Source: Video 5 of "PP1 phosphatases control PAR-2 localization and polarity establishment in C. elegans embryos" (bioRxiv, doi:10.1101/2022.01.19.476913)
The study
The authors film living early C. elegans embryos and ask whether PP1 phosphatases (catalytic subunits GSP-1 and GSP-2) act on the polarity protein PAR-2, which the kinase PKC-3 is known to phosphorylate. PAR-2 contains a short sequence (RLFF) resembling a PP1 docking motif.

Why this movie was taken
It compares embryos with and without an intact motif. Green is GFP fused to PAR-2 at the endogenous gene, so it reports where PAR-2 is. Left panel, gfp::par-2°: control embryo from a mixed population of mothers, either homozygous wild-type or heterozygous for the mutation. Right panel, gfp::par-2(RAFA): homozygous mutant, with two residues of the motif changed to alanine (RLFF to RAFA). Frames are midplane fluorescence images taken every 10 s, starting in the one-cell embryo during the early polarity establishment phase. No clock is printed; some movie frames are repeats. Anterior is left, posterior right. Scale bar 5 µm.

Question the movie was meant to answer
Where is PAR-2 over time in each embryo, and does changing the motif make any difference to its distribution or to the division?

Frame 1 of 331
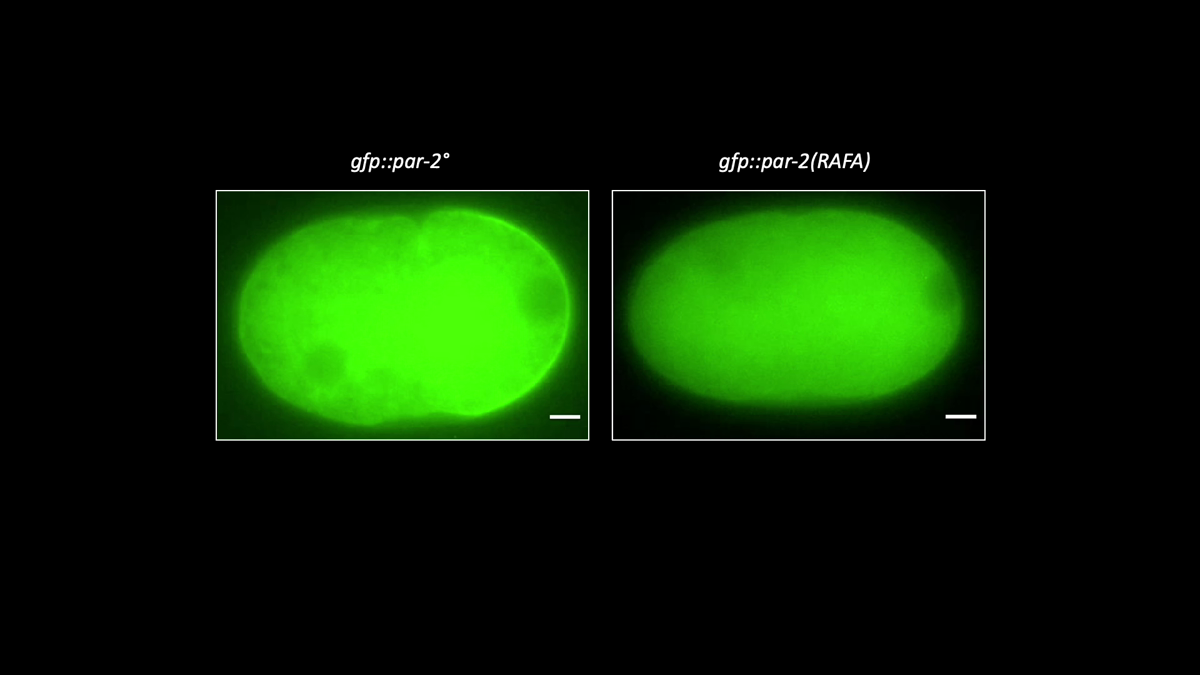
The C. elegans zygote is splitting its cortex into two opposing domains so that its first division will be unequal. Normally, a cue from the sperm-derived centrosomes drives actomyosin flow toward the anterior, carrying PAR-3/PAR-6/PKC-3 with it, while PAR-2 loads onto the posterior membrane. PKC-3 phosphorylates PAR-2 and keeps it off the anterior cortex, so a phosphatase that reverses this should help PAR-2 load. The RAFA change is meant to weaken PP1 docking, and the test is whether PAR-2 can then still reach and hold the posterior cortex.

In the control, PAR-2 already lines the posterior cortex as a thin rim that ends near an ingression, probably the pseudocleavage furrow, which reports a contractile anterior cortex. The male pronucleus lies at the posterior pole and the female pronucleus is in the anterior half; both exclude GFP::PAR-2 and so appear as darker discs in a large cytoplasmic pool.

In the RAFA embryo, PAR-2 is almost entirely cytoplasmic, with no clear posterior rim even though a pronucleus sits against that pole. That fits PAR-2 kept off the membrane, but this embryo has no deep furrow and may simply be slightly younger, so a delay cannot yet be told from a failure to load.

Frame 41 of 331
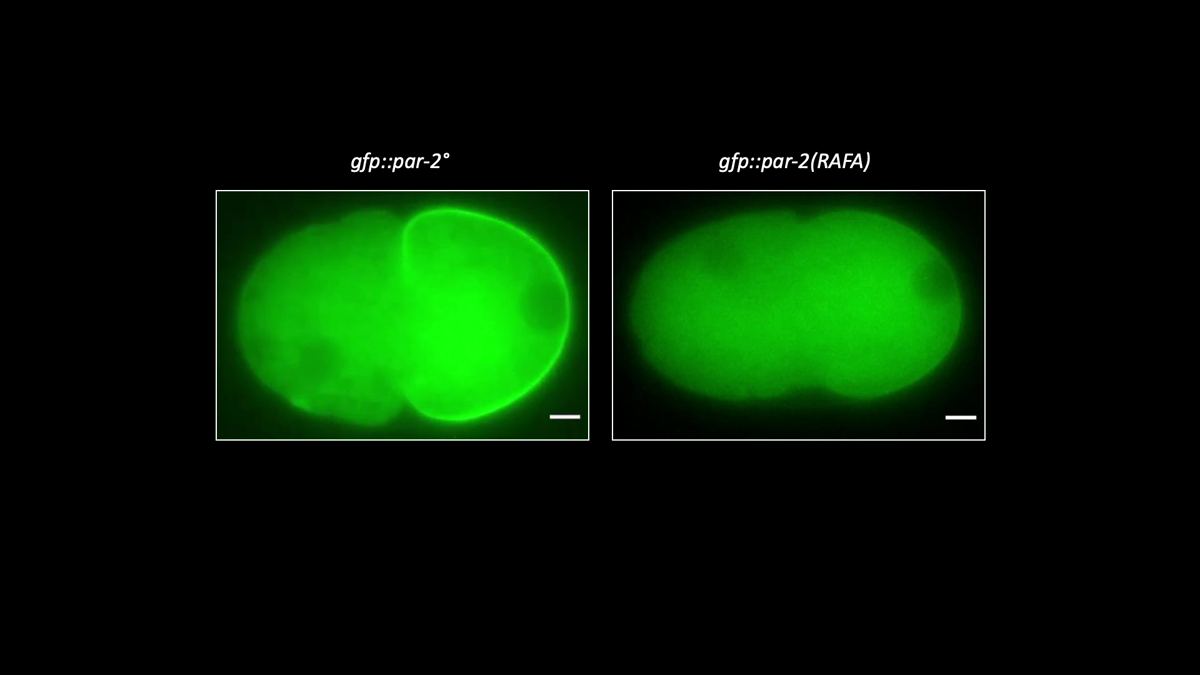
The control zygote is now building its posterior domain: more PAR-2 is binding the membrane behind the furrow. Its rim strengthens steadily and, as the pseudocleavage furrow deepens, follows the furrow's posterior face inward and stops near the tip. The boundary between PAR domains thus coincides with the furrow, probably because PKC-3 ahead of it keeps phosphorylating PAR-2 off the cortex.

The RAFA zygote has also begun to ingress on both sides near mid-length, more shallowly and later. Its cortex can therefore contract in an organised way, probably in response to the same centrosomal cue; PAR-2 is known to be dispensable for the initial flows. Yet no PAR-2 rim appears, although the control already had one when its furrow was comparably shallow. This weakens the "slightly younger" explanation and favours a loading defect, consistent with poor PP1 docking leaving PAR-2 phosphorylated, though phosphorylation is not measured here. In both embryos the pronuclei remain far apart, so meeting has not begun.

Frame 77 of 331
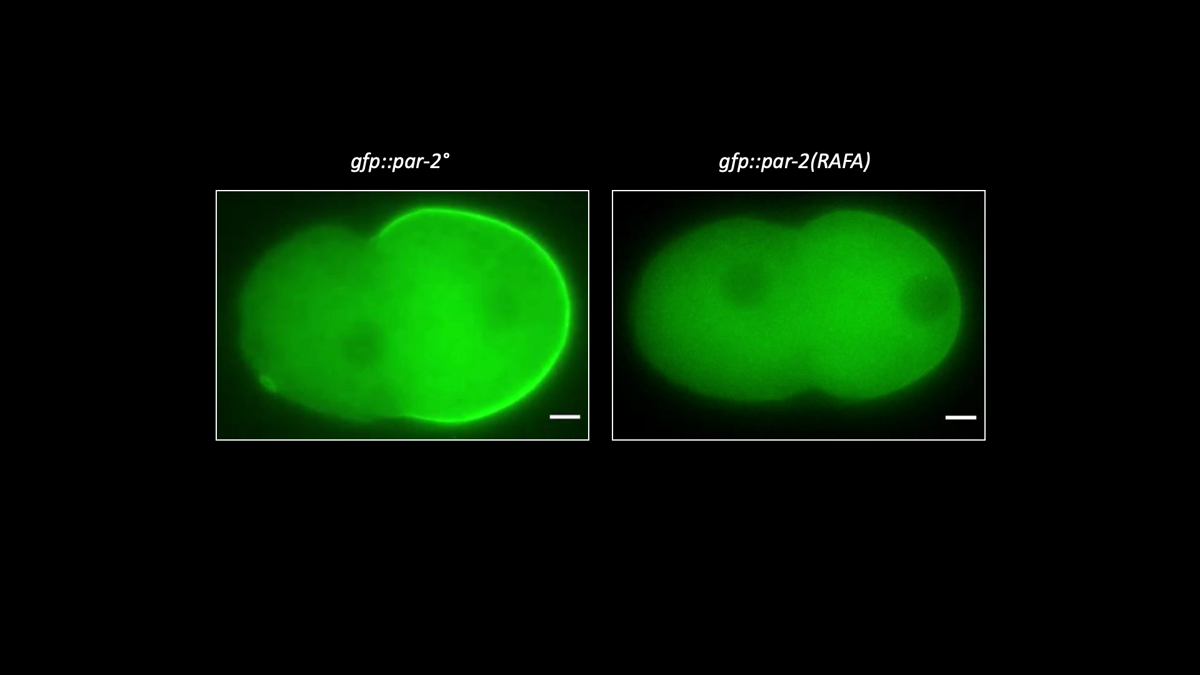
The control zygote is passing from establishing its posterior domain to keeping it. The pseudocleavage furrow relaxes as its contractile cortex loosens, yet PAR-2 stays on the membrane as the infolded rim flattens back onto the surface. Its edge even sits slightly farther anterior, so the deep fold is not needed to hold the boundary; mutual exclusion with PKC-3 probably does so. Meanwhile the female pronucleus moves posteriorly and the male pronucleus leaves the posterior cortex, the latter mostly late in the interval. Such movements are known to depend on microtubules and dynein.

The RAFA zygote also deepens its furrow, most clearly on one side, then broadens and relaxes it. Its female pronucleus moves inward, but the male pronucleus has barely left the posterior pole, so it still lags the control. PAR-2 nevertheless forms no clear rim through this whole contractile phase, further favouring failed loading over delay, though later recruitment remains possible.

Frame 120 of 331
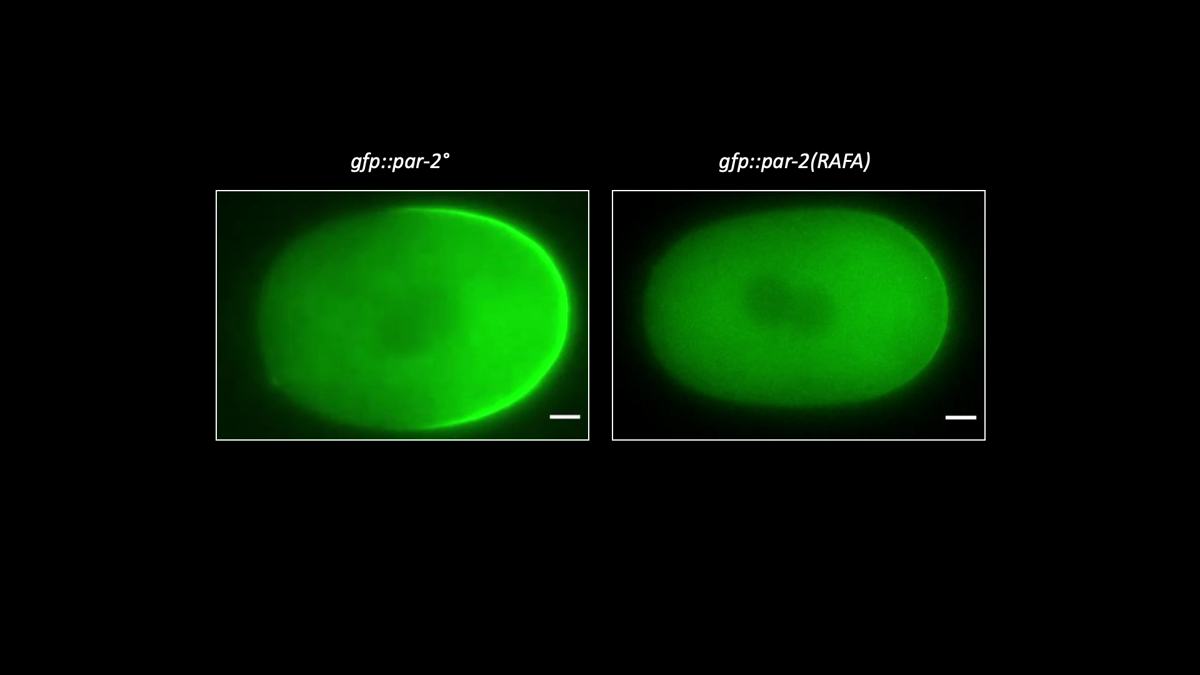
Both zygotes bring their pronuclei together and carry the pair toward the cell centre, where the spindle will form. The pronuclei close the gap quickly and become adjacent in the posterior half, then move anteriorly more slowly. This is normally driven by dynein and the microtubules of the sperm-derived centrosomes, which are not labelled here. The RAFA pair meets at about the same time as the control's, so the mutant's earlier lag has largely disappeared and general delay now explains little.

The control's furrow is gone, yet PAR-2 keeps a continuous posterior rim that ends near mid-length. The domain is thus being maintained without a fold, probably by mutual exclusion with PKC-3.

The RAFA zygote now loads a little PAR-2 after all. As its furrow relaxes and the male pronucleus leaves the pole, a thin cap appears on the posterior membrane, only a few percent brighter than the cytoplasm beneath; it peaks around pronuclear meeting and is already weakening at the end. The anterior pole shows none, so some posterior cue still acts. Centrosomal microtubules can shield PAR-2 from PKC-3 in other work (PMC3785961) and may do so here; flattening of the pole may also make the cap easier to see. The RLFF motif therefore appears dispensable for pronuclear meeting and centring but needed for robust PAR-2 loading.

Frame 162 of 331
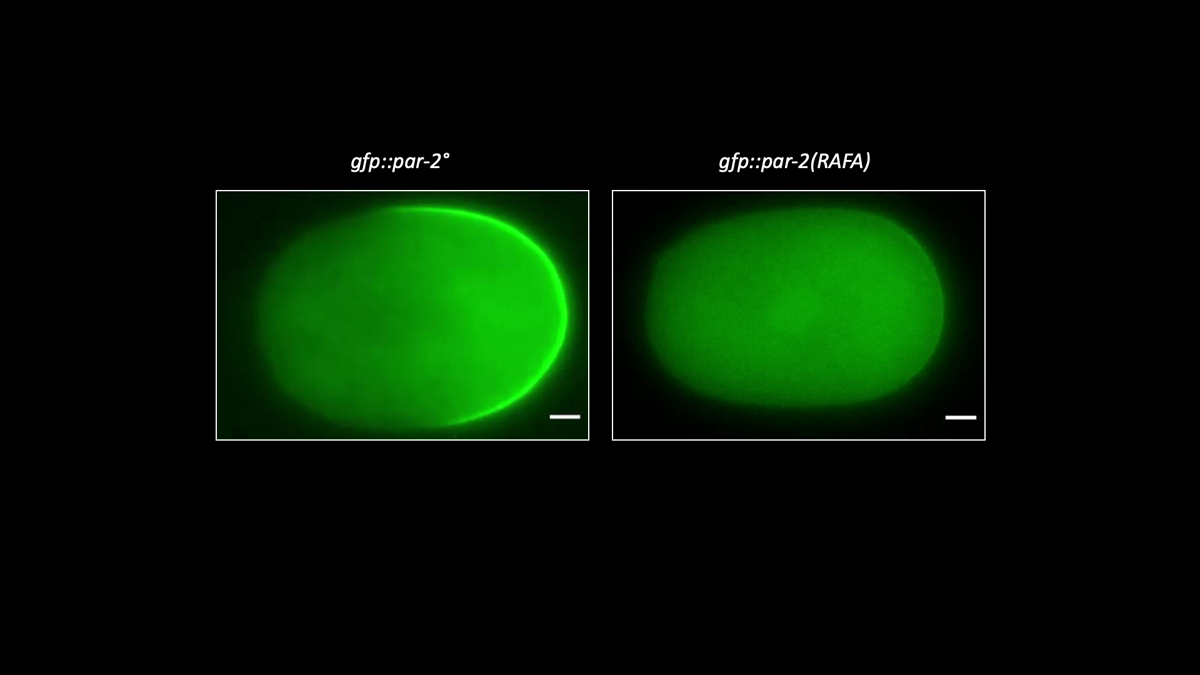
Both zygotes now enter mitosis: their nuclear envelopes probably become permeable, so GFP::PAR-2 floods the space that the pronuclei had excluded. The RAFA pair finishes a small anterior shift, shrinks to one fading disc, then disappears. The control's darker patch fades first, by roughly 30-40 s. Loss of focus is less likely, since both pairs fade in place near the cell centre. Mitotic entry is thus only slightly later in the mutant, so the motif seems dispensable for it.

After the disc is lost, the RAFA zygote holds slightly more PAR-2 at its centre than around it. This may be trapping in the forming spindle region, but the spindle is unlabelled.

The control keeps its posterior PAR-2 domain, with nearly fixed edges, across this transition. The RAFA cap does the opposite: the faint PAR-2 it had gathered at the posterior pole fades before the pronuclear disc is lost, leaving at most traces. The small amount loaded is therefore not locked in, probably because too little PAR-2 is present to hold PKC-3 away. The modest overall dimming in both embryos could be photobleaching, but that would not erase the cap's contrast with the cytoplasm beneath it.

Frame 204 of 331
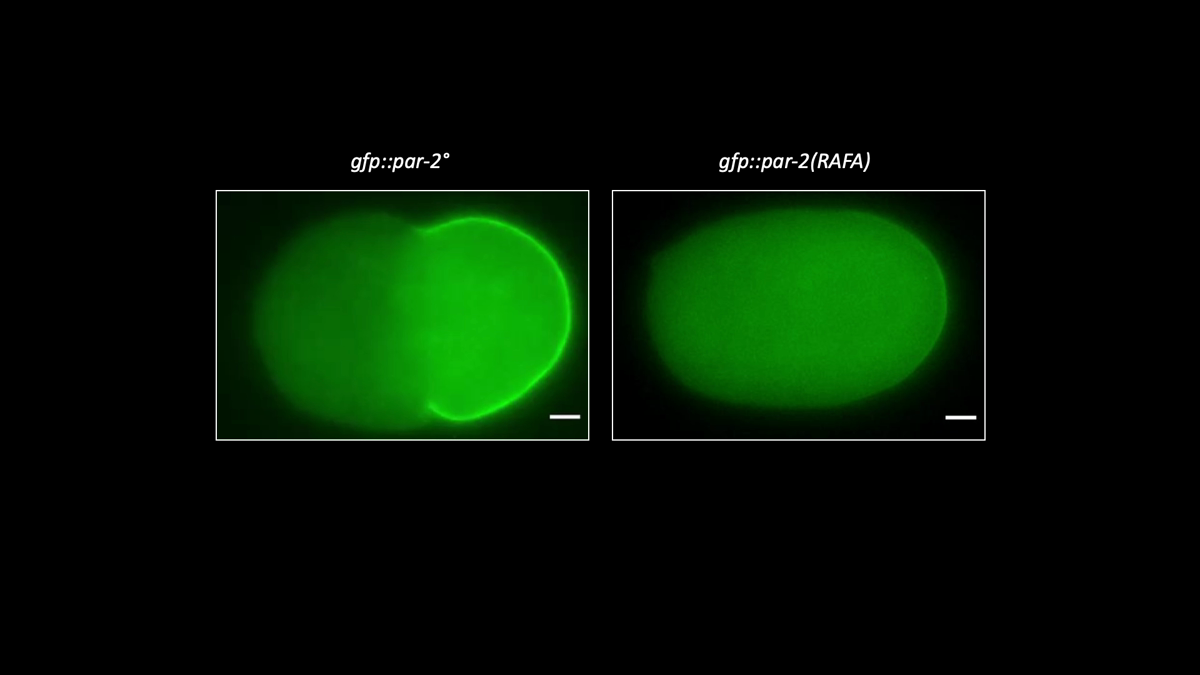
The control zygote holds its PAR-2 domain through most of mitosis, then starts cytokinesis. The cortex around the domain edge first flattens, then folds inward on both sides late in the interval. PAR-2 follows the posterior face of each fold, and its edges, previously offset, become nearly opposite. Cortical flow during ingression probably carries the upper edge posteriorly into the furrow. The furrow lies slightly posterior of the middle, which should leave a larger anterior cell with little cortical PAR-2. It is normally positioned by spindle signals, so its match with the PAR boundary need not mean that PAR-2 places it. The sharper contrast between the halves may include out-of-focus light from cortical PAR-2.

The RAFA zygote has not visibly furrowed, only rounding out its posterior end slightly, so it divides later. Its central PAR-2 enrichment fades smoothly, as expected if it was tied to the early spindle region. At the end of the interval a thin PAR-2 cap reappears at its posterior pole, again only a few percent above the cytoplasm. The membrane there can thus bind PAR-2 weakly a second time late in mitosis, perhaps as PKC-3 activity or spindle microtubules change, but nothing like the control's domain forms.

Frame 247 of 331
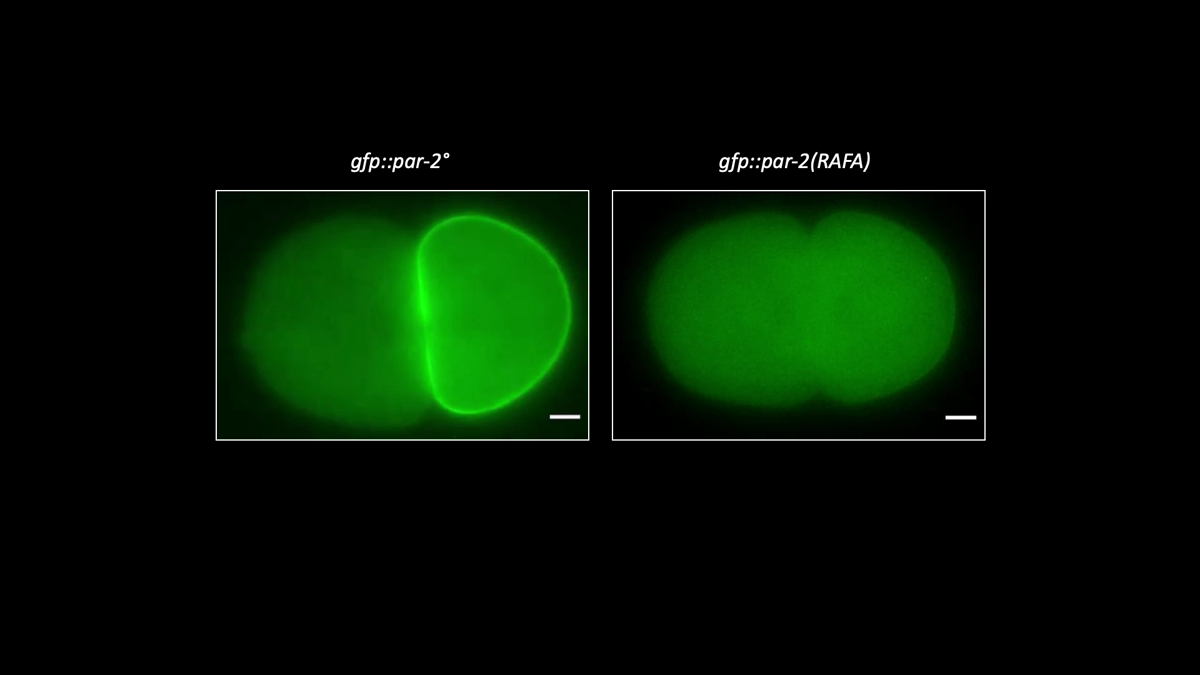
The control zygote completes its first division and passes its PAR-2 domain to the smaller posterior daughter, P1. Both furrows cut inward, the deeper one leading, with PAR-2 lining them up to their tips. A faint membrane line then bridges the gap, and PAR-2 fills it in until a continuous rim encloses P1. PAR-2 probably spreads or loads onto the new membrane, most likely on P1's side, although the two touching membranes cannot be resolved. The larger anterior daughter, AB, shows no outer PAR-2 rim.

The RAFA zygote starts cytokinesis about a minute after the control, first on one side and then on the other, so its division machinery works. Its furrow settles at about 53-54% of embryo length from the anterior end, close to the control's 52-55%, so this embryo gives little sign of a more equal division. The faint PAR-2 cap at its posterior pole vanishes as the furrow begins to cut in, and PAR-2 marks neither the furrow nor the poles, remaining cytoplasmic on both sides. Small areas that exclude PAR-2 begin to appear on either side of the furrow near the end, probably re-forming nuclei. Without labelled membrane, completion of its division cannot be judged.

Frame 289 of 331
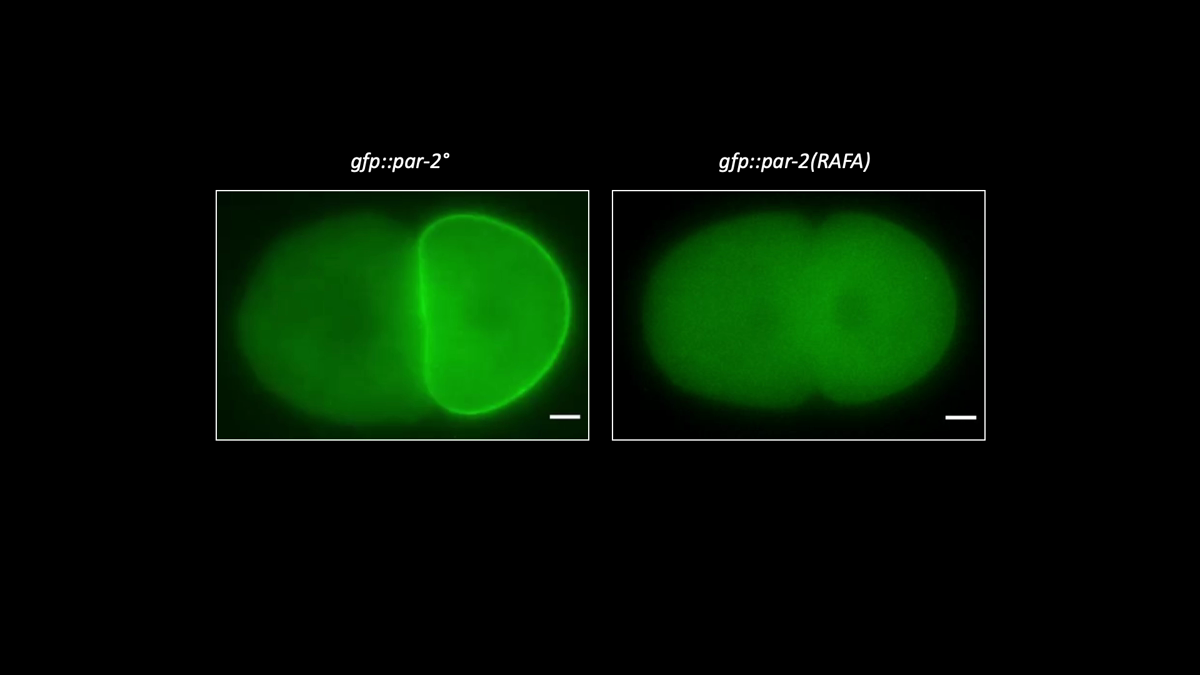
Both embryos are leaving mitosis and rebuilding nuclei. In the RAFA embryo the two areas that exclude PAR-2 sharpen into discs, the posterior one clearer at first, and begin to move apart. One nucleus on each side indicates that chromosomes were segregated, and the notches persist without regressing. Two daughters are therefore likely, though the membrane between them remains unmarked. Diffuse dark regions also emerge in the control's AB and P1, so the mutant's lag is no longer evident.

Control P1 keeps PAR-2 on its outer cortex, but the rim facing AB loses about 40% of its strength, most toward one end of the contact. The outer rim holds steady over the same time, so bleaching is a poor explanation. P1 is known to repolarise before its own unequal division, so this may be early clearing of PAR-2 from its anterior side, though membrane tilt could contribute.

The RAFA daughters show no PAR-2 rim, not even the faint posterior cap seen in the zygote, so a new cell cycle has not yet restored loading. PAR-2 is richest in a broad band of cytoplasm between their nuclei; the band is several micrometres wide, too broad for a membrane rim, and its cause is unclear.

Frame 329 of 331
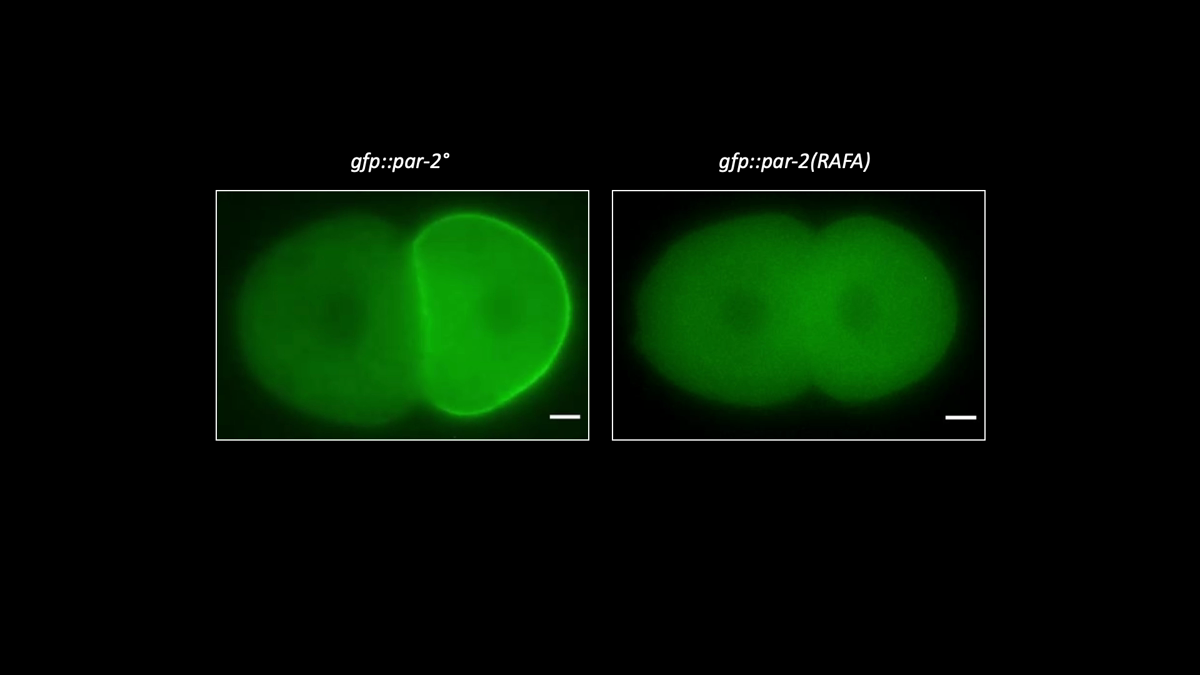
Control P1 is repolarising. PAR-2 keeps fading from its AB-facing side, most completely toward one end of the contact, until only a weak, patchy line remains at roughly half its strength at the start of the interval. Its posterior cortex stays clearly lined at undiminished strength, although the rim thins near the contact's corners, so clearing beyond the contact fits better than bleaching. PKC-3 probably displaces PAR-2 from P1's anterior side, preparing an unequal division, though membrane tilt could contribute. P1's cytoplasm also remains richer in PAR-2 than AB's.

Nuclei in all four daughters now exclude PAR-2 more sharply, as expected for interphase. The RAFA nuclei have moved well apart, one on each side of persistent notches, supporting two daughters. Neither daughter shows a PAR-2 rim, so robust loading has failed through the first division and into the next cycle, while division itself proceeds. The notches lie about as far posterior as the control's contact, so in this pair losing the PAR-2 domain has not made the two cells clearly more equal in length.

